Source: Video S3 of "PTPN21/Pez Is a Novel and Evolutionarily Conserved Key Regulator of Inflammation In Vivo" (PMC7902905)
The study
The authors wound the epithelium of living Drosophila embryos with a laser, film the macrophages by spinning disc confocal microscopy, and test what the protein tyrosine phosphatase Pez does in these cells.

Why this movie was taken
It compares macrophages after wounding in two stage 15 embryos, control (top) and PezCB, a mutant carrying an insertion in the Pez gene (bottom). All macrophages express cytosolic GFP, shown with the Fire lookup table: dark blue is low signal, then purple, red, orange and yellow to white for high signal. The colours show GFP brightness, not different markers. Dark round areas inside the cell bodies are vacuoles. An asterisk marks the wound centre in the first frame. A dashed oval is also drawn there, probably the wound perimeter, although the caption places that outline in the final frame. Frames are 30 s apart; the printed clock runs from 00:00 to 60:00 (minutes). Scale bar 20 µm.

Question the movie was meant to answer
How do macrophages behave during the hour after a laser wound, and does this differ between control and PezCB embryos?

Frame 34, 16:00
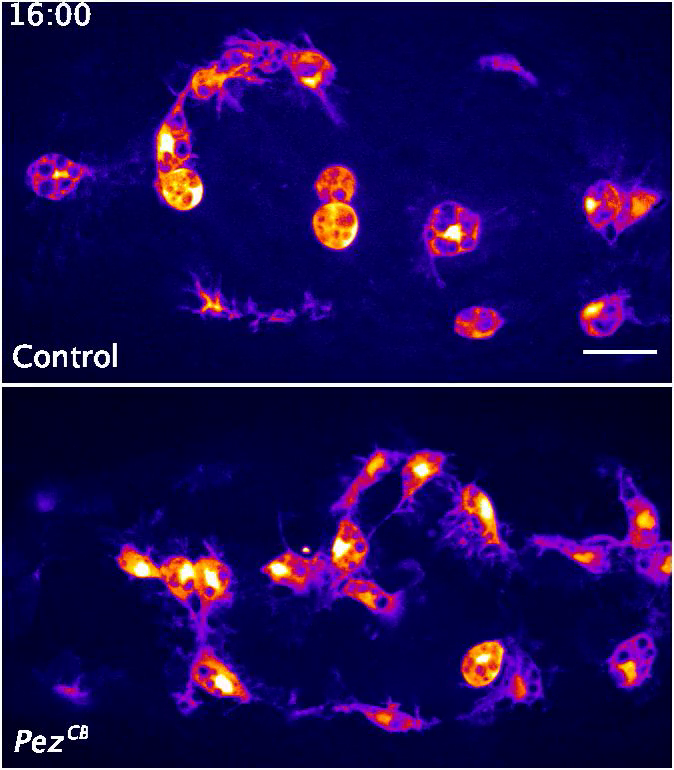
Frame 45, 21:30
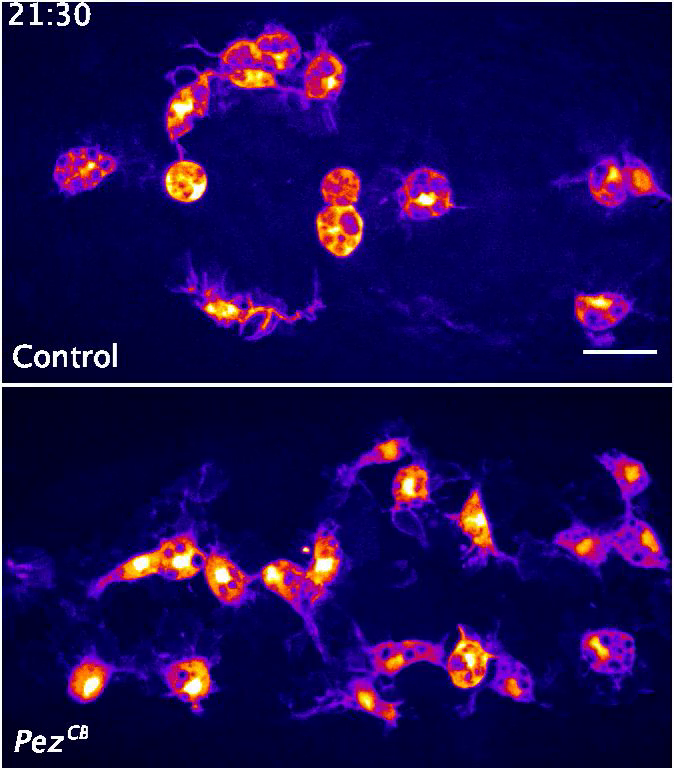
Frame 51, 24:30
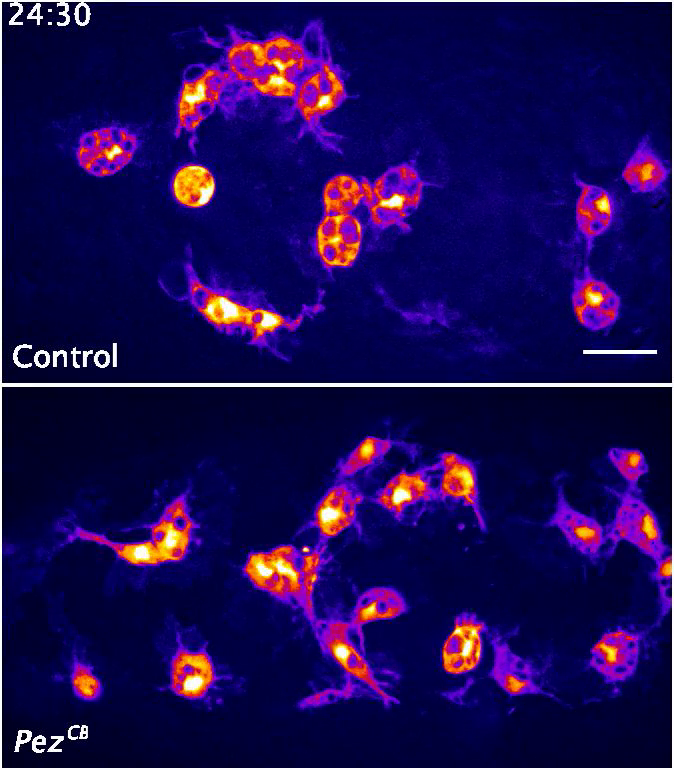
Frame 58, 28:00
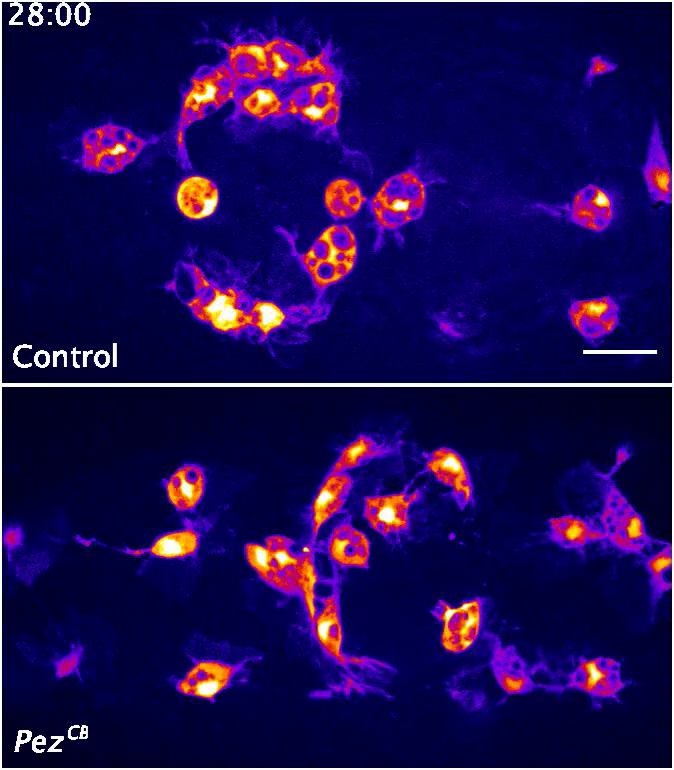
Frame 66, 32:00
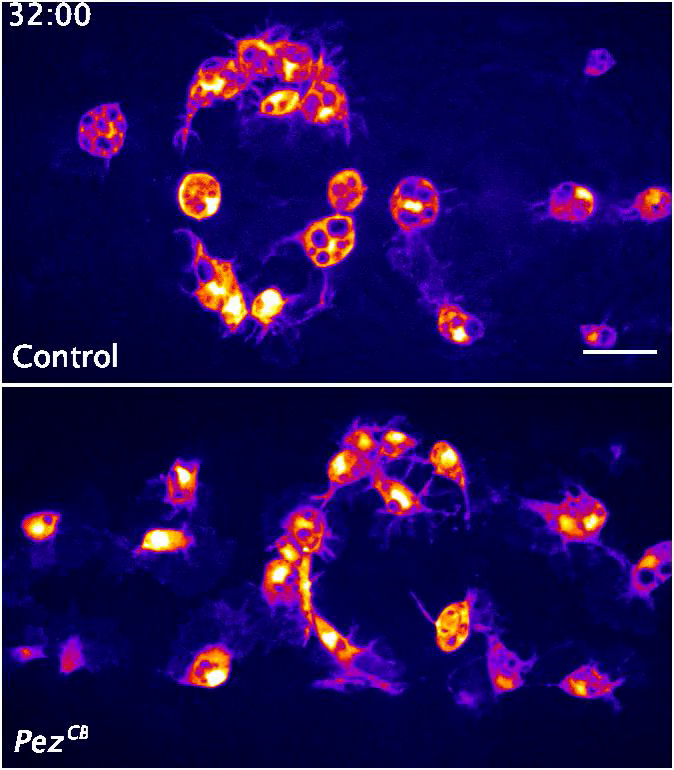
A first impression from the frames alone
Macrophages on one side of the PezCB wound shift together, as if carried by tissue. Seen: between about 16:00 and 60:00 two unconnected margin cells on the same side slide in nearly the same direction by a similar amount, roughly 15-20 µm as read from the contact sheets. Outside cells beyond them shift the same way, and the opposite arc shifts less. The vacuolated cell moves this way while its lamella points the other way. The earlier notes stress that it does not advance outward and miss that its body is carried slowly inward, ending well inside the oval drawn at time zero. The final cell-free hole is off-centre from the first-frame asterisk. Inference: asymmetric wound contraction plus embryo drift probably carries these cells, so part of the reported approach and lack of outward advance may be passive. Control also shows a smaller offset in the opposite direction. This affects any directionality comparison made in fixed image coordinates.

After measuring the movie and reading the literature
The wound slides and may carry edge cells
In the one mutant fly embryo shown, the outline of the wound shifts about 14 micrometres sideways in the picture between 10 and 60 minutes, so part of the movement of immune cells on its edge is probably a ride on moving tissue; the one control embryo's wound shifts a similar distance the other way.

The decisive test, registering cells to labelled epithelium, cannot be run here, and background registration gave no usable answer. What follows rests on one PezCB and one control embryo.

The observation holds. From frame 34 to 122 both named margin cells (2 of 2) move about 20-21 um left and end higher, with nearly equal late rates of 0.37 and 0.39 um/min. Of 12 track pieces starting on the right, 11 go left; of 11 starting on the left, 5 do. The vacuolated cell moves while its lamella faces the other way.

What moves them? A bright dot gives a position reference: it creeps by about 1.3 um in an hour, so stage drift is small. The paper's Fig 1B shows this embryo with the wound outline, defined in brightfield according to the Methods. Measured from the dot, its centre goes 13.6 um left between 10 and 60 min; its right edge moves 18 um and its left edge 9 um, both leftward. The dot passes from outside the wound to inside. Contraction alone would bring the left edge rightward, so translation dominates. Debris beside the right edge also moves left, by less.

In the wound's frame the vacuolated cell lies 27, 19, 17.5 and 17 um from the centre at 10, 20, 40 and 60 min: an early advance, then little. It looks well inside the frame-1 oval because that oval is out of date; on the 60-min outline it is at the margin.

So I keep the reader's idea that part of the motion is passive, but put bulk shift first and contraction second. Several results go against a simple version. Left-side cells do not shift together; distant cells show no step correlation; the tracked cells move about 9 um in frames 34-58 when the outline moves little; and control background correlation peaks near zero shift. Attraction to the wound predicts the same left-right pattern, so active migration surely contributes, above all for outside cells. The cause of the shift, embryo movement or local tissue flow, is untested.

The control outline moves about 12.5 um the other way, so nothing points to Pez. Recruitment counts refer to the current perimeter and should be safe. Tracks used for speed and meandering have no stated drift correction in the passages read, but no genotype bias is shown. Embryo rolling is a nuisance already noted in a protocol. This is a caution about image coordinates, not new biology.

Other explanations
1. Asymmetric contraction as the main driver, about 10%. For: the right edge moves twice as far as the left and width falls about 9 um. Against: the left edge moves outward.

2. Independent active migration toward the wound as the main cause, about 20%. For: leftward on the right side and mixed or rightward on the left is what attraction predicts; mean step correlation of 87 distant pairs is 0.02-0.04, and of the two margin cells 0.06 and 0.15; motion in frames 34-58 outpaces the outline. Against: the outline and debris move too, the lamella faces the other way, and the vacuolated cell does not approach the wound centre after 20 min. The correlation test is weak: localisation jitter is large and no positive control was run. Outside cells probably combine both.

3. Stage drift: excluded to about 1.3 um if the dot is fixed to the mount; if it is on the embryo, the wound still moves relative to it.

4. Embryo roll: a possible form of the preferred explanation, though a roll about the long axis should move things up or down.

5. Pez effect: no support; 1 control embryo shows a similar shift the other way, and n = 1 per genotype cannot test it.

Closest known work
Nearest: PMC2830251 (passages opened), a protocol for live imaging of embryonic hemocytes, says an embryo will occasionally roll during a timelapse, mainly a problem in longer movies. Same: embryo motion disturbs hemocyte movies. Differs: no wound and no measured translation in the passages read. What is left as new is only a measurement in this movie.
PMC4985561 (passages opened): hemocyte bias toward wounds, and wounds closing by a contractile actomyosin cable; no drift correction seen in the passages.
PMC6432709 (searched by terms): no match.
PMC5018081 and PMC7618379 (listing only, not opened): correction of cell tracks for bulk movement in kidney culture; drift as a general live-imaging problem.

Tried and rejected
Background and silhouette registration: low-pass correlation almost flat between zero and peak shift (PezCB peak +17 to +29 px at late times, opposite to the outline); band-pass peaks weak and tied (-31 and +23 px); outline apex unstable; control background peaks near zero shift although its wound outline moves. None supports the drift reading, and the method was not shown to recover a known shift, so it is not counted as decisive.
Distant-pair velocity correlation: null, low power, no positive control.
Hot-pixel reading of the dot: rejected, it creeps smoothly.
Debris and Fig 1B ellipses were read by hand (error perhaps 1-2 um, plus the authors' drawing error); debris was not auto-tracked.
Left/right sign counts do not separate drift from attraction to the wound.

